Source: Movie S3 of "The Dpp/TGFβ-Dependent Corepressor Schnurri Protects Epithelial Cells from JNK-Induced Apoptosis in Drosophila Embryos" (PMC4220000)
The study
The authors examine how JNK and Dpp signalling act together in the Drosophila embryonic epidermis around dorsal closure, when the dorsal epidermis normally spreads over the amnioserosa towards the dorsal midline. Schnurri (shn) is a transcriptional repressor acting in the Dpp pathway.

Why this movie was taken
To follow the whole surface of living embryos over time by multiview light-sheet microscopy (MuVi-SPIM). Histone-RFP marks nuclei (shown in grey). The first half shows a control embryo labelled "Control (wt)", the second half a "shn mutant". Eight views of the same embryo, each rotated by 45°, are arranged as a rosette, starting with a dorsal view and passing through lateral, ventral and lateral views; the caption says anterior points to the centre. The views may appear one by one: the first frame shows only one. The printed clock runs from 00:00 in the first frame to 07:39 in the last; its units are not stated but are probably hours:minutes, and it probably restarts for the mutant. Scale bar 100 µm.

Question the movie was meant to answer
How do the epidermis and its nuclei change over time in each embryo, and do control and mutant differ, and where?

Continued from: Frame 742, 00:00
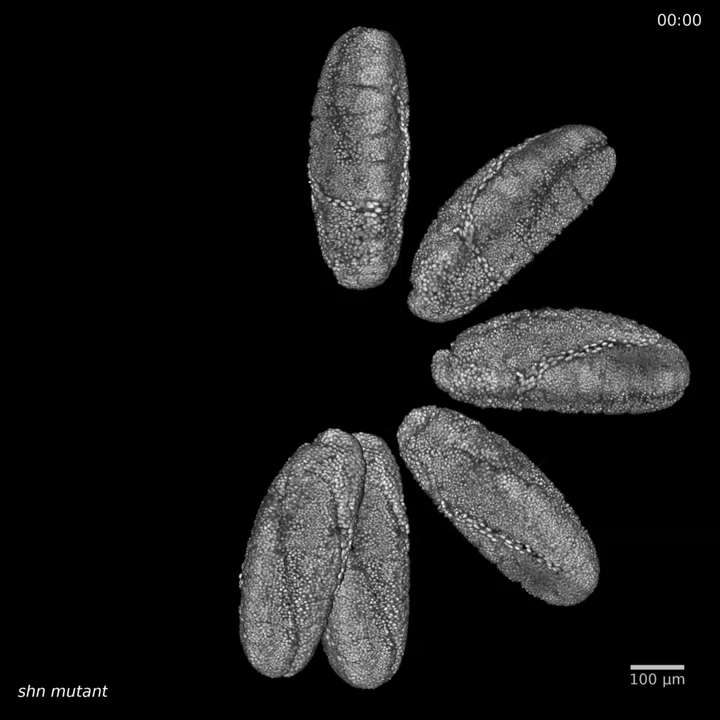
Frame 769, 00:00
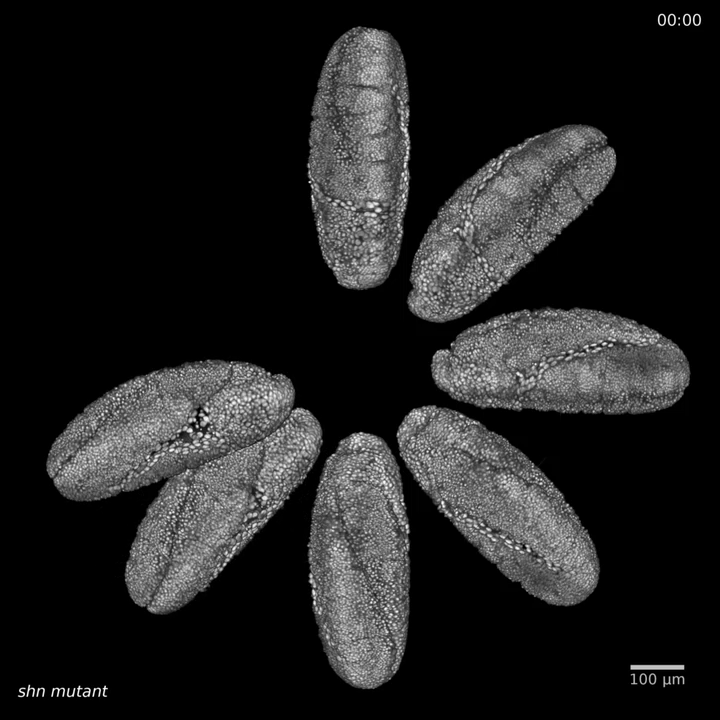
The *shn* mutant has still not developed: the clock stays at 00:00 while it is turned from its belly onto the second flank. The midline groove now runs into the posterior notch, and it lies closest to mid-view just past the nominal ventral angle. This supports the earlier readings that it marks the ventral midline and that the embryo is rolled.

The trunk epidermis here is a continuous sheet of small Histone-RFP nuclei. A chain of large nuclei borders it dorsally, so the amnioserosa is squeezed between trunk and folded tail on both sides. Where this chain nears the head, the nuclei are loosely clustered around dark gaps, unlike the compact chain opposite. The gaps are probably stretches of thin, flat amnioserosa over yolk, opened unequally by an off-centre tail. Local cell loss remains possible, but no debris or spreading hole shows it.

A fold crosses this flank behind the head, probably at the head–trunk boundary. It could also be a mutant irregularity; later frames can test this.

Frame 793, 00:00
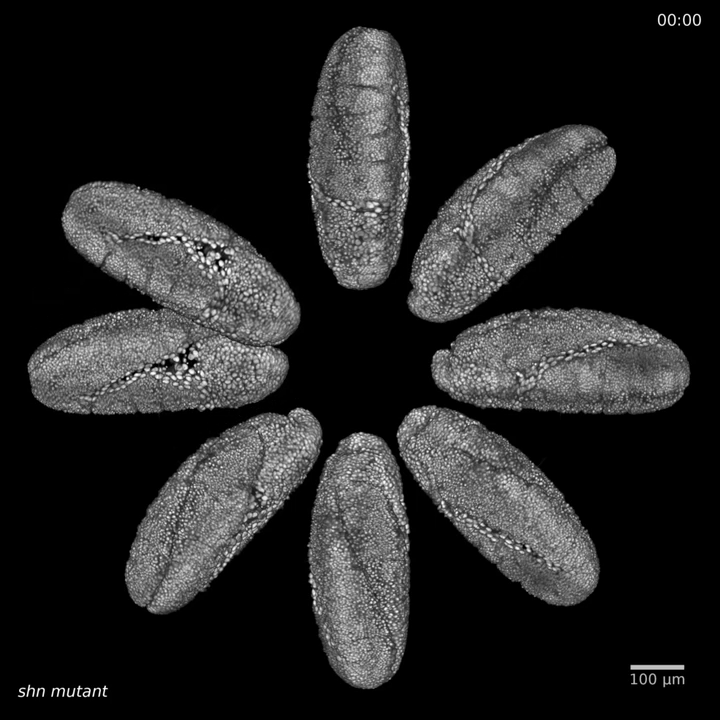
The *shn* mutant is still at 00:00 and has only been turned from its second full flank to the dorsolateral side, so this completes its starting survey without any development. Here the amnioserosa forms a narrow chain of large Histone-RFP nuclei between trunk and folded tail. It widens into a triangle where trunk, head and the tail's front corner meet. The dark gaps stay within this triangle, among intact-looking large nuclei, and the bordering epidermis is not broken up. The control's amnioserosa also had dark spaces between its nuclei, so flat cells over yolk remain the better explanation than cell loss, although without a membrane marker a small tear cannot be excluded.

Furrows divide the folded tail into regular units here too, while the trunk flank stays smooth. Segmentation is therefore under way on both sides. The epidermis starts essentially continuous all around, but at an apparently earlier stage than the control, so later comparisons should match stages rather than clock times.

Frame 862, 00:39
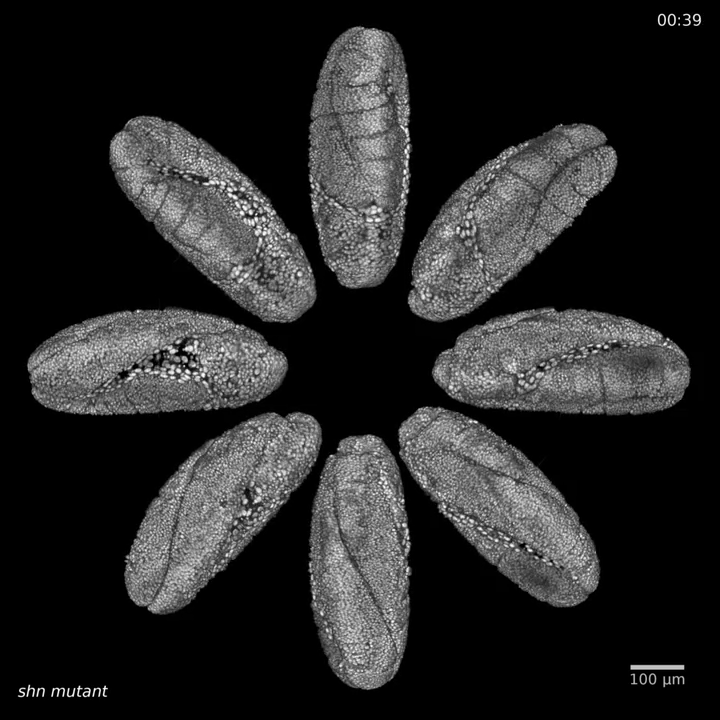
The *shn* mutant is still in the extended germ-band stage and is deepening its segments without retracting. The tail's front edge stays close to where it began, while furrows on the folded tail sharpen and lengthen. Segment-border cells are probably constricting and sinking inward.

The ventral midline tightens from a loose strip into a thin, continuous groove, and nuclei beside it become more evenly spaced, perhaps as remaining ectoderm cells close ranks after neuroblast departure or divisions. The groove slants across the belly, so the roll I proposed earlier is not enough: the germ band is probably also twisted, whether or not *shn* is the cause.

The fold behind the head fades on the second flank, favouring a transient head–trunk fold over a lasting irregularity. Beside it, dark gaps in the amnioserosa widen and extend backward among intact-looking large nuclei, probably as thin cells spread over yolk, though a tear remains possible. The bordering trunk epidermis stays continuous.

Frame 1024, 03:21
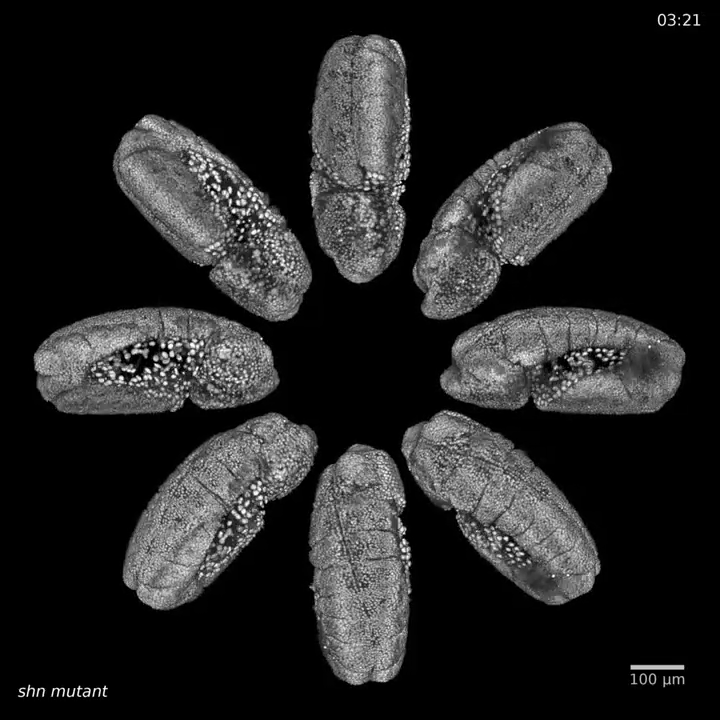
The *shn* mutant keeps patterning its segments, but its germ band remains largely extended. The tail's front edge first creeps slightly toward the head, turns back at about 02:00, and by 03:21 has receded only part of the way, whereas the control had retracted by about 00:51. Meanwhile, furrows spread along the trunk flanks and across the belly, so the embryo is no longer simply younger: segmentation and retraction have come apart. The ventral midline also straightens, so part of the twist was temporary.

Between trunk and tail, the amnioserosa spreads into broad pockets of large, spaced Histone-RFP nuclei, gradually on one flank and mostly after 02:54 on the other. The nuclei stay intact, favouring stretched cells over yolk, though tears cannot be excluded without a membrane marker. In other mutants, faulty amnioserosa blocks retraction, so impaired Dpp response there or in the epidermis could slow it here.

By 03:21 a deep constriction separates head from tail, and dorsal head nuclei are patchy, perhaps from thinning or cell loss. The trunk epidermis remains largely continuous, but the folded tail still blocks normal closure.

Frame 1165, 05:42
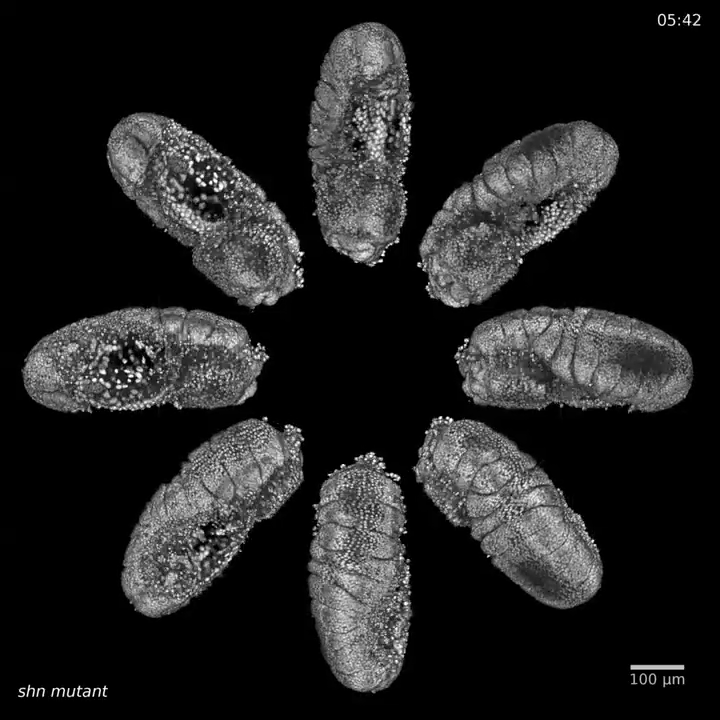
The *shn* mutant now retracts its germ band, and as it does so it begins losing cells where its dorsal epidermis should be preparing to close. The tail withdraws mainly between about 03:30 and 04:50 and exposes the amnioserosa, so retraction is severely delayed rather than blocked.

Damage starts before withdrawal is over, and on both sides. By 03:51 a nearly nucleus-free pocket lies behind the head on one flank. From about 04:10 to 04:45, small, bright, scattered Histone-RFP nuclei and dim, nucleus-poor strips appear along the border between epidermis and amnioserosa on both flanks. By 05:42 this disorder covers most of one flank above the belly. The opposite flank keeps ordered cells and deep furrows below a damaged dorsal strip and head. Bright cells appear outside the head from about 04:27 and form a cluster by 05:03, while the head remains external.

Cell death and detachment are probable, though no death marker shows this. The pattern suits the leading edge, where JNK is normally active. JNK activates the pro-apoptotic gene *reaper* in embryos (PMC5344535), so one guess is that losing Schnurri repression leaves such a gene unchecked.

No smooth, narrowing oval follows. The amnioserosa breaks into a dense crescent and sparse bright nuclei over dark yolk, some of which could be yolk nuclei, and the trunk twists so that the opening swings toward the more damaged flank.

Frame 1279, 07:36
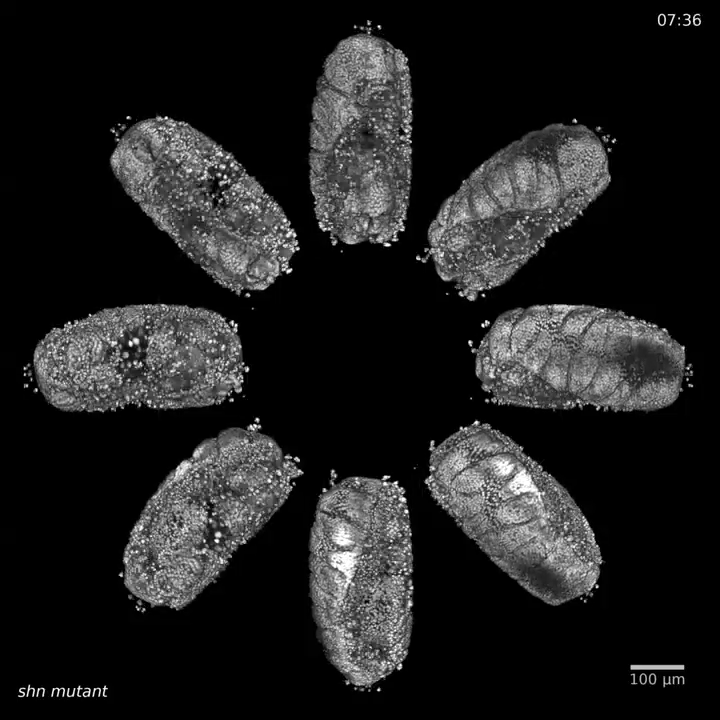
The *shn* mutant loses much of the covering over its back and one flank, and internal organs come to lie at the surface. Looped, tube-like tissue appears toward the posterior of the damaged flank by about 06:10 and is unmistakable by 06:42; it is probably hindgut or Malpighian tubules. The dense crescent of amnioserosa nuclei disappears by about 06:27, leaving sparse, bright nuclei over a round window of dark yolk. After 06:57 this window shrinks quickly as rounded masses of small nuclei advance from both sides. These are probably midgut spreading around the yolk, so the shrinking opening is not good evidence that epidermis or amnioserosa is closing it.

The edge of the ordered epidermis on this flank draws back toward the ventral midline, and the trunk has rolled or twisted as well, which brings the damage into the ventral view. Small, bright Histone-RFP nuclei litter the exposed area, probably dying or detached cells, perhaps including macrophages. More bright cells collect outside the posterior end. The opposite flank keeps ordered nuclei and segmental furrows, but its dorsal strip and head are disordered too.

The body shortens by about a tenth and its ends become blunt, probably through unequal tension or collapse. Two intense patches beside the ventral midline, at the damaged epidermal edge, flash at 06:39 and 07:00 and brighten steadily after 07:30. They keep segment outlines, so compacted epidermis is likelier than exposed nerve cord, and uneven imaging could contribute.

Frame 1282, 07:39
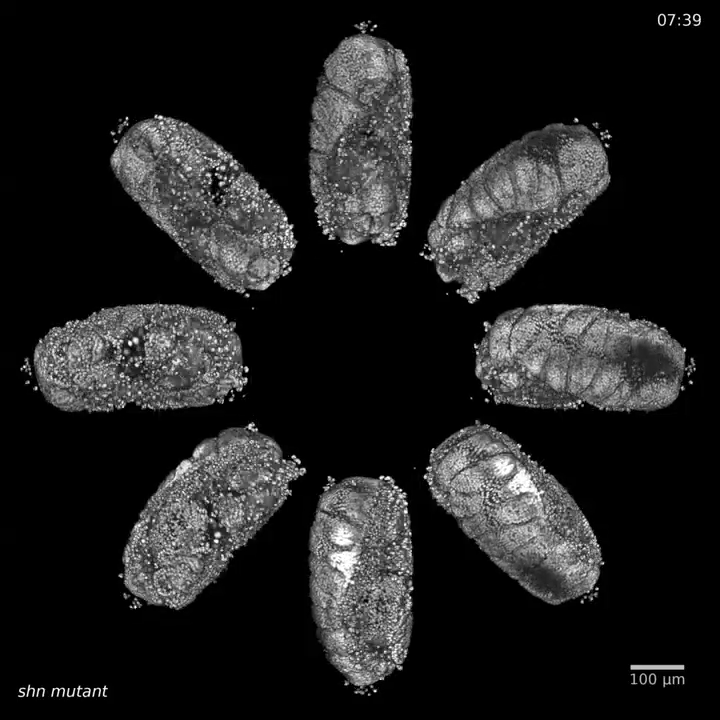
The *shn* mutant makes no new developmental step in these last three clock minutes. The gap on the damaged flank persists with a few large, bright nuclei, probably the last amnioserosa cells or yolk nuclei, between the exposed organ-like masses. Bright cells outside both ends shift slightly against the tissue beneath, as loose, shed cells would, and no clear body twitch is visible.

This end point allows a rough stage-matched comparison. The control went from a retracted germ band at about 00:51 to a narrow slit two and a half hours later and to continuous dorsal epidermis by 03:57. The mutant has had a little over two and a half hours since retraction ended near 05:00, yet it has lost dorsal epidermis instead of advancing it, something the control never did. Delayed retraction alone therefore probably does not explain the missing seam.

Ordered nuclei and deep furrows survive on the belly and on much of the opposite flank, so Schnurri loss does not destroy all epidermis equally: the dorsal side and head suffer most. Unrepressed target genes could promote death of dorsal cells or weaken adhesion, with the twisted, late retraction adding mechanical damage. Histone-RFP cannot separate these causes, or prove cell death.

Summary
During dorsal closure, two flanks of epidermis replace the amnioserosa, a temporary sheet over the yolk. Earlier work showed that amnioserosa contraction, a leading-edge actomyosin cable and zippering drive this, coordinated by JNK and Dpp; Histone-RFP shows only the nuclear rearrangements.

The control finished retracting its germ band by about 00:51. Its oval amnioserosa narrowed to a slit by about 03:25, and the dorsal epidermis was continuous by 03:57. The head was largely internal by 04:51. Fine segmental grooves then spread backward. From 06:39 the trunk surface jumped sideways and back, perhaps early muscle activity, though misaligned views could contribute.

The *shn* mutant began with an extended, segmenting germ band and a largely continuous epidermis. It retracted mainly between 03:30 and 04:50. During this, from about 03:50–04:45, ordered nuclei were lost behind the head and along the epidermal border on both flanks, and bright cells appeared outside the head. One flank then lost most of its ordered covering, looped, organ-like tissue lay exposed from about 06:10, the body shortened, and a gap remained at 07:39.

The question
The movie answers partly. Control and mutant clearly differ: at 07:39 the control is closed, evenly segmented and intact all around, whereas the mutant has lost ordered epidermis over its back, head and one flank, with a gap, exposed internal tissue and loose cells at both ends. The belly and most of the opposite flank keep ordered nuclei and deep furrows. Loss therefore starts at the dorsal border, where JNK and Dpp normally act. The frames at 04:10–04:45, 05:42 and 06:42–07:39 show this best.

Delay alone probably does not explain the defect, since the mutant lost dorsal epidermis at a stage when the control's advanced. Death of leading-edge cells is a good guess, because JNK activates pro-apoptotic *reaper* in embryos (PMC5344535). But with one embryo each and nuclei only, the movie cannot show cell death, JNK or Dpp activity, or whether Schnurri acts in epidermis or amnioserosa.

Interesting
1. Segmental furrows deepened while the mutant's germ band stayed extended until about 03:30. Segment formation may therefore run independently of retraction, which may need Schnurri in the amnioserosa. The uncoupling is fairly sure in this embryo; the cause is a guess. Restoring *shn* in each tissue separately, across many embryos, would test it.

2. Damage began at both dorsal borders but became far worse on one flank, the side toward which the opening swung. Unequal mechanical strain may worsen a weakness shared by both flanks. The asymmetry is clear, but embryo rolling complicates its extent, and causation is uncertain. Membrane and caspase reporters, laser cuts to measure tension, and scoring of twist against damage would test it.

3. Organ-like loops and rounded masses kept changing shape at the uncovered surface, and the masses closed over the yolk after 06:57. Gut may thus continue its own morphogenesis without epidermal cover, and a shrinking opening can be mistaken for closure. The exposed loops are clear; their identity as hindgut, Malpighian tubules or midgut is a guess. Gut, amnioserosa and epidermal markers with optical sections would test it.

